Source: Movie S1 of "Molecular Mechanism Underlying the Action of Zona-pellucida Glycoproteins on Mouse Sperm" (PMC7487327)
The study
The authors examine how mouse sperm respond to glycoproteins of the egg coat (zona pellucida), using dyes for calcium and pH and sperm from several knockout mice. One knockout lacks the sodium/proton exchanger NHA1 (gene Slc9b1), and its sperm motility is also analysed.

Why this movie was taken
It is the wild-type recording for comparison with Slc9b1-knockout sperm (a separate movie). A single mouse sperm, tethered to the glass of a shallow perfusion chamber, is filmed at 37 °C before and after perfusion with 25 mM NaHCO3 (bicarbonate), which activates the soluble adenylyl cyclase that makes cAMP. The opening label reads "Wild-type sperm at 0 mM". Dark-field microscopy, no fluorescent marker: the sperm head and flagellum appear bright on black. The paper does not identify the large grey rounded area at upper left. Single panel. Recorded at 200 frames per second; playback speed, total duration and the moment of perfusion are not stated. No scale bar in the frames shown.

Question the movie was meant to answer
How does the flagellum of a wild-type sperm beat before and after bicarbonate, and does the beat differ between the two conditions?

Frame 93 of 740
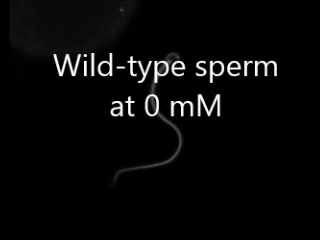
A single wild-type mouse sperm is shown before bicarbonate, with its soluble adenylyl cyclase not yet stimulated and its cAMP presumably low. The cell has a hooked head, a midpiece packed with mitochondria, and a long principal piece that tapers to the tip. Along the tail runs the axoneme, nine doublet microtubules around a central pair. Dyneins burn ATP to slide neighbouring doublets, and because the doublets are anchored at the base and linked along their length, sliding becomes bending. When dyneins on opposite sides take turns, bends alternate and travel from head to tip.

In sperm generally, bicarbonate raises cAMP within seconds, and protein kinase A then phosphorylates tail proteins, usually making the beat faster. The perfusion tests that switch here, giving the reference for sperm lacking NHA1.

At this instant the flagellum holds a shallow curve near the head, a strong opposite bend in the principal piece, and a sharper reversed bend close to the tip. Such alternating curvature fits a travelling wave, so the axoneme is probably active even without added bicarbonate. One frame cannot distinguish this from a tail holding a fixed shape, nor give a beat frequency; later frames must show the bends moving.

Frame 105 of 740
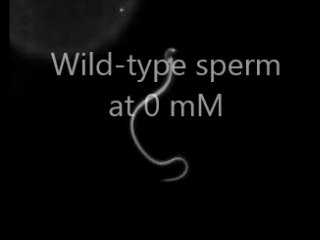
The axoneme is actively beating before bicarbonate, which settles the earlier doubt about a fixed shape: its bends travel from head to tip. The tail's last reversed bend runs off the tip, the strong principal-piece bend moves toward the end and tightens into a hook, and the shallow bend near the head deepens as it moves down the tail. Finally the midpiece starts a new bend of opposite sign. The old hook is still on the tail, so the pattern is on its way to its mirror image and only about a third of a beat has passed.

This reversal at the base fits dyneins on one side of the axoneme handing over to those on the other. The travelling bend probably sharpens because the outer dense fibres and fibrous sheath thin toward the tip, leaving less stiffness to resist bending. The tethered head stays in place but pivots as the neck reverses, so the tether behaves like a hinge and most of the motion appears in the free tail. Basal activity therefore needs no added bicarbonate, though uncertain playback timing prevents a reliable frequency.

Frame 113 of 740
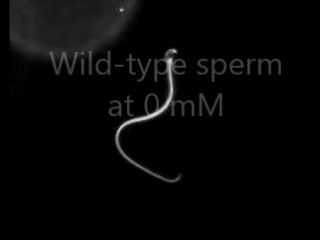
The flagellum carries its wave onward, and the bend that had just begun in the midpiece now matures. It deepens and moves away from the head, while the stretch nearest the head becomes almost straight, which probably precedes the next reversal there. The opposite bend ahead of it also shifts down the tail and swings further sideways. The terminal hook first shortens, then disappears off the tip, leaving only a small upturn belonging to the following bend.

For each bend to travel like this, dyneins must engage and release in sequence along the axoneme, passing active sliding toward the tip rather than bending the whole tail at once. In mouse sperm generally, glycolytic enzymes anchored to the fibrous sheath make ATP locally, helping power dyneins far from the mitochondria.

With the old hook gone, the tail is now roughly the mirror of the shape it held when first seen, so about half a beat has passed in all. The rhythm is basal, with no visible bicarbonate response.

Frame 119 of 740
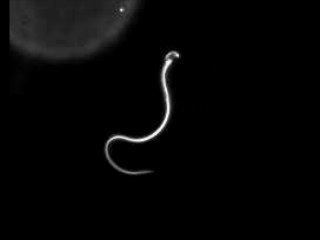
The flagellum now begins to reverse its bend at the base, which brings it to roughly three-quarters of a beat since the first note: the midpiece, straight a moment ago, starts a new shallow bend opposite to the one it has just released. That older bend travels into the principal piece and deepens. The bend beyond it moves toward the tip and tightens, while the terminal upturn straightens and the tip swings round. The signs of the bends match the first arrangement again, but the distal bend is still a large hook that has yet to run off, so the beat is not complete.

The return of the basal bend suggests dyneins on opposite sides of the axoneme have each taken a turn, probably switched by the curvature or force that sliding builds up. The head tilts as the neck bends, as expected for a compliant tether taking up the reaction. Movement comes in uneven steps, probably from playback rather than stalling dyneins, so this is not yet a reliable frequency. The cycle is the pre-bicarbonate reference.

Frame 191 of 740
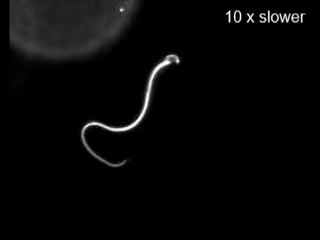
The flagellum makes about two full basal beats here, and they are unequal. In the first, the midpiece holds a deep bend just behind the head, with the head turned aside, and its dyneins are late to hand over. The older bends ahead keep travelling and leave the tip, so the delay is at the base rather than along the whole tail. That beat lasts about 43 frames from one launch to the next; the following one takes only about 27. This irregularity suggests that the switch at the base is not a strict clock, probably because it depends on load and the tether.

Otherwise the sequence is familiar. Each bend enters the principal piece, tightens in the distal tail and leaves as a small upturn, while the head pivots with the neck.

The "10 x slower" label appears partway, but the cell's motion keeps the same stepping rhythm across it, so both stretches probably play at the same slowed speed. The prolonged beat is therefore likely real.

The recording is still at 0 mM bicarbonate, so this variability belongs to the unstimulated cell.

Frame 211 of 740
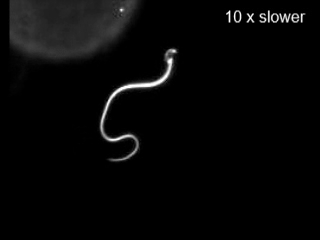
The flagellum goes through a little over half a beat here, seen by following each bend down the tail. The bend nearest the head moves into the principal piece and widens into a broad U. The bend ahead of it travels distally and tightens into a hook, while the old distal bend runs off the tip, which briefly straightens. The midpiece then starts a bend of opposite sign, so the pattern ends roughly as its mirror image, as expected if dyneins on the other side now drive sliding at the base.

The U keeps a flatter middle between two more curved ends. Curvature shows where sliding displacement changes along the tail, so this shape means the doublets are displaced most unevenly at the leading and trailing edges; it does not by itself show where dyneins switch. As the new bend forms, the head pivots markedly on its tether.

About four new images arrive in every six movie frames. If each is one 5 ms exposure, a frame stands for about 3.3 ms, and half a beat in some 16 frames suggests about 9 to 10 Hz, provisionally. The cell is still unstimulated.

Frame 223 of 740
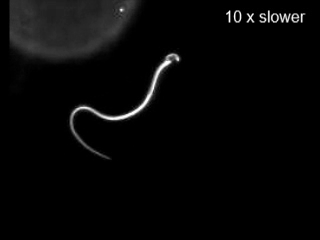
The flagellum clears its older bends off the tip while its base begins the next reversal, a little less than half a beat. The terminal hook shrinks and leaves first. The leading edge of the U-shaped bend then follows it out, so the tip loses its upturn and the thin end piece sweeps round in a gentle arc. The U's trailing edge survives as a rounded distal bend. Behind it, the midpiece's bend moves into the principal piece and broadens, while the neck starts to curve the opposite way and the head pivots with it. This sequence fits dyneins on the other side taking over at the base while the previous wave is still travelling.

The base therefore does not wait for the tip: at this moment one bend is leaving, one is mid-tail and one is being made. Several turns of dynein activity share the axoneme, each at a different place.

The pace agrees with the provisional 9 to 10 Hz, so the unstimulated rhythm is steady again.

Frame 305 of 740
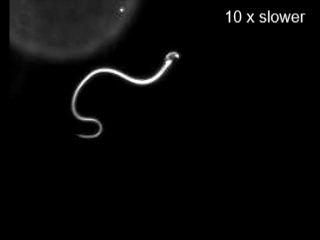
The flagellum keeps its basal rhythm for nearly three more beats. Its axoneme alternates between two roughly opposite shapes, as expected if dyneins on its two sides take turns. In one, the midpiece carries a bend with a broad opposite bend behind it; in the other, both bends have reversed sign. Bend size recurs too, so the cell shows no visible fatigue.

The tail does not keep the same direction, however. Averaged over each beat, it turns about the tethered head by some 7 to 8 degrees, always the same way. A beat with perfectly matched bends should not turn the cell, so its two halves are probably slightly unequal even without bicarbonate; in human sperm, such tethered rotation comes from an asymmetric beat [PMC5680276].

The tight hook now near the tip is not a new response. The axoneme is simply earlier in its cycle than in the last note, and the old distal bend has yet to run off.

Beats of about 28 to 34 frames suggest roughly 10 Hz, if each new image is 5 ms.

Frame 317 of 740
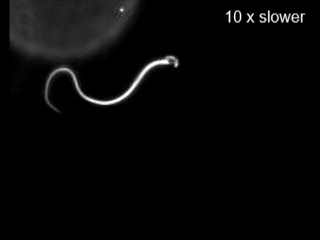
The flagellum clears its oldest bend and prepares its next reversal, which supports the earlier reading of the tight terminal hook as a phase of the basal beat. The hook shortens and runs off the tip first, then the leading edge of the U-shaped bend follows, leaving its trailing edge as a rounded distal bend. Meanwhile the midpiece bend moves into the principal piece, by roughly a quarter of the tail length, and broadens. Last, the neck curves the opposite way and the head pivots with it, probably as dyneins on the other side take over basal sliding.

This basal start is visible while two older bends are still travelling, so the axoneme need not finish one wave before launching another. The sequence repeats that of frames 211 to 223 over the same 12 frames. The 94-frame separation, about three beats of 31 frames, again gives roughly 10 Hz if each new image is 5 ms. There is no visible quickening: the unstimulated rhythm is holding.

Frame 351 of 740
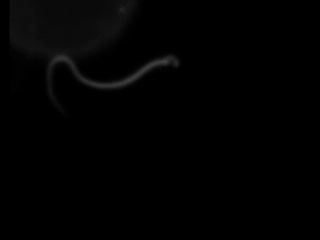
The flagellum completes about one full basal beat, with each half made in turn by opposite bends leaving the midpiece. The broad U-shaped bend moves down the principal piece, narrows into a hook and runs off the tip. About midway, after the opposite bend has left the base, the midpiece launches a bend of the same sign as the U. It becomes the new U, and the neck then begins to reverse again. The axoneme thus regains nearly its starting shape, with the new U slightly shallower.

Because the replacement bend forms while the old U is still in the distal half, a bend needs slightly longer than one beat to travel from base to tip. Dyneins at the base can therefore switch sides without waiting for the tip, as seen before.

A near-return in about 34 frames suggests just under 9 Hz if each new image is 5 ms, within the spread of earlier beats. The tail dims because this section fades out, not because the cell fails; it closes the pre-bicarbonate reference if, as seems likely, the perfused condition follows.

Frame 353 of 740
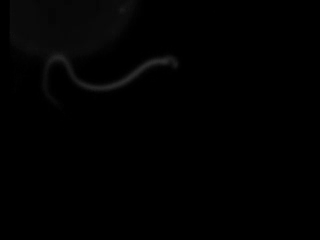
The flagellum is still beating as this section fades out, and its axoneme moves only a small further step through the basal cycle. The broad principal-piece bend shifts slightly toward the tip and deepens, partly making up the shallowness noted before. The hook ahead of it also moves distally, and the end of the tail curls a little further inward. At the base, the new opposite bend extends a little farther along the midpiece, as expected if the dyneins that have just taken over there keep sliding the doublets the same way.

This step is probably a single new image, about 5 ms or a twentieth of a 10 Hz beat, so the small advance fits the unchanged rhythm but is too short to refine it. The thin tip is nearly lost because the picture is dimming, so its apparent shortening says nothing about the cell. Nothing suggests that bicarbonate has raised cAMP.

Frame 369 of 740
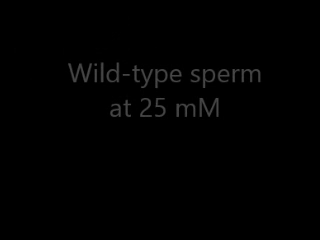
The axoneme is still running its basal wave when the reference recording ends. In the last faint view of the cell, the new midpiece bend has lengthened and deepened, and the principal-piece bend ahead of it has moved toward the tip and tightened. This is the expected next step of the same cycle, with no sign of a cAMP response. The distal tail is too dim to follow.

A title now announces 25 mM, the bicarbonate condition, so the perfusion and the cell's first reaction to it may fall in an unshown gap. In sperm generally, bicarbonate activates soluble adenylyl cyclase directly, and the cAMP it makes switches on protein kinase A, which raises beat frequency within seconds. If this cell responds similarly, bends should leave the midpiece more often, perhaps with a changed shape. The fair test is the number of frames per beat, against an average of about 31 here, with single beats usually between 26 and 36 and one of about 43.

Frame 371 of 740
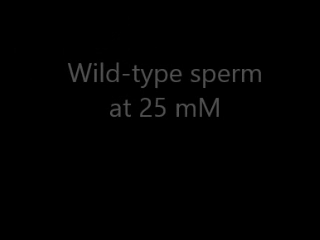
The sperm is not visible here: only the 25 mM bicarbonate title grows slightly brighter, so this interval says nothing about the flagellum's beat. The title also takes no known amount of the cell's time, so these frames cannot be counted as part of a beat or as a delay before a response.

What happens in the unshown gap matters, though. In other work on mouse sperm, bicarbonate enters the cell and binds soluble adenylyl cyclase, and the cAMP it makes frees the catalytic subunit of protein kinase A. Phosphorylation in the tail then probably lets dyneins complete their side-to-side switching sooner. If that has already happened when the cell returns, the first beats shown may be fully stimulated, and the onset of the response will be missing. The basal average of about 31 frames per beat, with its wide beat-to-beat spread, remains the comparison.

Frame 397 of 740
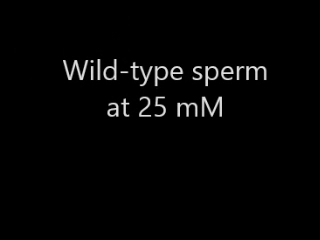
The sperm stays out of view while the 25 mM bicarbonate title brightens, so this interval gives no evidence about the flagellum, and its frames cannot be counted as response time.

When the cell returns, two kinds of change should be kept apart. In other work on mouse sperm, the early bicarbonate response, through cAMP and protein kinase A, makes the beat faster and more symmetric [PMC2991337]. Calcium entry through CatSper, the pH-sensitive channel of the principal piece, instead tends to deepen bends on one side. A run of beats all shorter than the shortest basal ones, about 26 frames, with balanced bends would therefore point to cAMP, whereas a persistent lopsided curve would suggest that calcium is also involved. Beat shape alone cannot prove either, since no calcium, pH or cAMP is measured here. The same distinction would help in judging sperm lacking NHA1, whose loss lowered cAMP synthesis by soluble adenylyl cyclase in one earlier mouse study [PMC4823964].

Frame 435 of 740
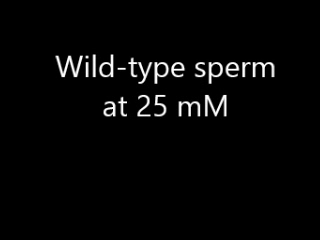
The sperm is still hidden behind the 25 mM bicarbonate title, so this interval shows nothing of its flagellum or of any cAMP response, and its frames still cannot be counted as response time.

One point matters for reading the cell when it returns. In the 0 mM recording the motion stepped in the same way with and without the "10 x slower" label, so the label probably did not mark a change of speed. A basal beat was caught in about 20 separate images, and its bends could be followed from midpiece to tip without gaps. Even a beat twice as fast would still be caught in about ten images, too many for whole beats to be skipped unnoticed. Any bicarbonate effect can therefore be judged from unlabelled stretches too, provided the stepping is unchanged and single bends are traced continuously down the tail; views many frames apart could still mislead.

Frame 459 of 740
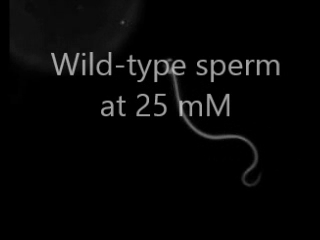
The flagellum is beating in the 25 mM bicarbonate section, and its axoneme still makes alternating bends that travel toward the tip. The broad principal-piece bend of the first faint view moves distally and narrows as the older hook leaves the tip, then tightens into the new terminal hook. Behind it an opposite bend grows, and then the midpiece supplies a fresh bend of the original sign. The tail thus nearly regains its starting shape, with bends of both signs.

The near-return takes about 16 frames, half the basal average of 31 and far below the shortest basal beat of about 26. The bends can be followed step by step, so no whole beat is hidden between views. This fits cAMP and protein kinase A quickening dynein switching, though neither is measured.

The tail now points well away from where it last lay, roughly 80 degrees round the tethered head, and the head has turned with it. The cell therefore turned during the unshown gap, so the time since perfusion is unknown and the response's onset is probably not shown.

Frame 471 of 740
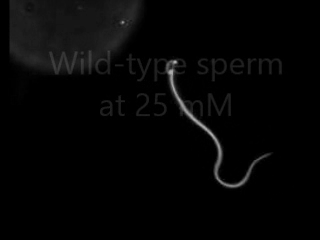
The flagellum keeps sending alternating bends tipward in bicarbonate, and its base reverses twice within this interval. The terminal hook runs off first as the midpiece launches a bend opposite to the broad U ahead of it. That U travels distally and tightens, while the bend in front of it shrinks out through the tip. The neck then curves back the other way and the head pivots with it. This is what dyneins on the two sides taking turns would produce, and bends of both signs still leave the midpiece, so there is no sign of a lasting one-sided calcium-type curvature.

The new basal bend has not yet reached where the old U began, so this is roughly three-quarters of a beat in 12 frames, consistent with the earlier count of about 16 per beat. Before bicarbonate, the same 12 frames covered only about two-fifths of a beat. Each bend can be traced through small steps, so the repeat strengthens the case that the dyneins are switching sooner, with cAMP and protein kinase A the likely but unmeasured cause.

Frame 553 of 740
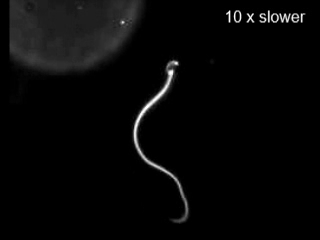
The flagellum holds a clearly faster beat in bicarbonate, completing between four and five beats here at about 17 to 21 frames each. At 5 ms per new image that is about 16 Hz, against about 10 Hz before. Within the labelled section the main bend tightens to the tip while a new bend of the same sign rises behind it, and the tail returns to nearly the same shape after 18 frames. This fits cAMP and protein kinase A hastening dynein switching, though neither is measured. The rhythm steps on unchanged where the "10 x slower" label appears.

The beat also changes shape. The proximal tail bends less, and the head pivots only about 30 degrees per beat, where it swung 40 to 55 before, so the work moves toward the distal tail. There, in most beats, a few short bends appear while the main bend crosses mid-tail; the basal tail did not do this.

The tail meanwhile turns about its tether by about 35 degrees, as it also turned before bicarbonate, so that turning is no new calcium response.

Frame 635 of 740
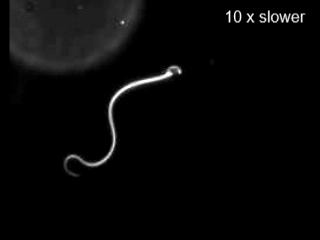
The flagellum keeps up its faster beat in bicarbonate, making nearly five beats of about 17 frames, or about 17 Hz at 5 ms per new image. That is some 1.8 times the basal average and more regular than before, in agreement with protein kinase A hastening dynein switching.

The beat is now lopsided along the middle of the tail. Bends of one sign reach nearly twice the curvature of opposite bends there, which become strong only nearer the tip. Before bicarbonate the same sign was favoured only in the proximal tail, with balanced bends farther down, so the bias has spread rather than appeared. Calcium entry could do this, but so could the higher speed or the tether.

Short distal ripples return in most beats at the same phase, as the favoured bend crosses mid-tail, which makes them part of the new waveform rather than chance. The thin tail probably buckles or lags against fluid drag there, though dyneins could drive them.

The tail turns a further 35 to 40 degrees about the head, still about 8 degrees per beat, as in the basal state.

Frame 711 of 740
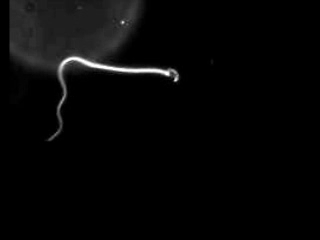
The flagellum holds its quickened beat through more than four further beats, and the rhythm is unchanged when the "10 x slower" label goes. Its dyneins recreate one arrangement 51 frames apart: a nearly straight midpiece, a sharp bend in the principal piece and small ripples beyond. That is three beats of about 17 frames, or about 17 Hz at 5 ms per new image, against about 10 Hz before. It agrees with sustained cAMP and protein kinase A signalling.

The ripples come back once in nearly every beat, at this same phase, though their number and depth differ. They appear as the main bend sweeps past mid-tail, when the thin distal tail probably lags or buckles against fluid drag.

Bends of one sign still dominate the middle of the tail, and opposite bends grow strong farther down. At the matching phase the proximal tail has turned by some 25 to 30 degrees about the head, the usual 8 degrees or so per beat. Per unit time the cell now turns nearly twice as fast as before bicarbonate, simply because it beats more often, so the turning gives no evidence of a calcium rise.

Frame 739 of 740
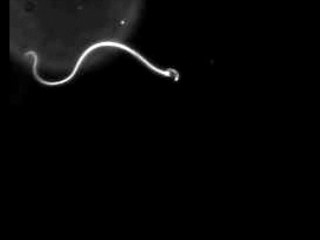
The flagellum holds its quickened beat to the end of the movie. A new bend deepens in the proximal tail, travels down the principal piece and tightens into the distal hook, while the next bend of the same sign rises behind it. Phases return after about 18 frames, near 16 to 17 Hz at 5 ms per new image, against roughly 10 Hz before bicarbonate.

The distal ripples return with the next beat but are weaker: a small extra bend shows near the tip as the main bend comes through, and within a few frames the distal tail is one smooth opposite curve. Their timing is tied to the beat while their strength varies, as expected if they arise where a thin tail meets changing fluid load.

Bends of one sign still form earlier and deeper in mid-tail, and the tail drifts slightly about its tether. It now crosses the large rounded body in the image without visibly losing its wave. This wild-type cell thus answers bicarbonate mainly by beating faster, with shallower proximal bends. That fits protein kinase A hastening dynein switching, but one cell with no cAMP measurement cannot prove it.

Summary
The sperm flagellum is driven by an axoneme whose dyneins slide neighbouring doublet microtubules. Anchoring at the base turns sliding into bending, and taking turns between opposing dyneins makes alternating bends. Without added bicarbonate (frames 93 to about 357), bends left the midpiece, travelled down the principal piece, tightened into a hook and ran off the tip in slightly more than one beat. Beats averaged about 31 frames, mostly 26 to 36, with one prolonged beat of about 43 (frames 121 to 164) in which the base was late to reverse. About four new images arrive per six frames, so at 5 ms per image the average is roughly 10 Hz.

A title hid the cell from about frames 359 to 440, so the onset of any response is missing, and the cell had turned about its tether when it returned. In 25 mM bicarbonate (to frame 739), bends still travelled tipward, but beats took 16 to 21 frames, averaging just over 17, or roughly 17 Hz. Proximal bends became about 40 per cent shallower and the head swung less, while distal bends kept their size and gained short ripples.

In other work, bicarbonate raises cAMP through soluble adenylyl cyclase, and protein kinase A then quickens beating; a light-driven rise in cAMP took mouse sperm from about 7 to 18 Hz [PMC4298566]. This cell fits that pathway, which was not measured here.

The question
The movie largely answers it for this one cell. Before bicarbonate, the wild-type flagellum beats at about 10 Hz, somewhat irregularly, with large bends along the whole tail (119 to 337). Afterward it beats about 1.8 times as fast and more evenly, with shallower proximal bends and a one-sided bias in mid-tail (477 to 739). Motion steps identically with and without the slow label, so the ratio is sound; the absolute frequencies assume that every recorded image is shown. In the companion movie, a sperm lacking NHA1 takes about 25 frames per beat both before and after bicarbonate, so the quickening seen here is absent there, consistent with the weaker cAMP synthesis reported in Nha1-deficient sperm [PMC4823964]. One cell per genotype, an unseen onset and no bicarbonate-free perfusion control leave cause and generality open.

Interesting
First, the tail turns steadily about the head, always the same way, by about 8 degrees per beat in both conditions. The knockout cell also turns in both. The beat is therefore slightly unequal even before bicarbonate, and faster beating only speeds the turning. Moderate confidence; test by tracking turning per beat in many cells and with different attachments.

Second, in bicarbonate, bends of one sign reach nearly twice the curvature of opposite bends in mid-tail, whereas before only the proximal tail favoured that sign. One side's dyneins may engage more strongly, perhaps through calcium, or speed or the tether may bias them. Moderate confidence in the shape, low in the cause; compare curvature maps with calcium imaging and CatSper-null sperm.

Third, short distal ripples occur at one phase of nearly every bicarbonate beat (481 to 727) and in no tracked labelled beat before it. The thin tail may buckle or lag against drag in the faster beat, or its dyneins may add a second rhythm. Moderate confidence in the timing, low in the cause; image faster and vary the fluid's viscosity.

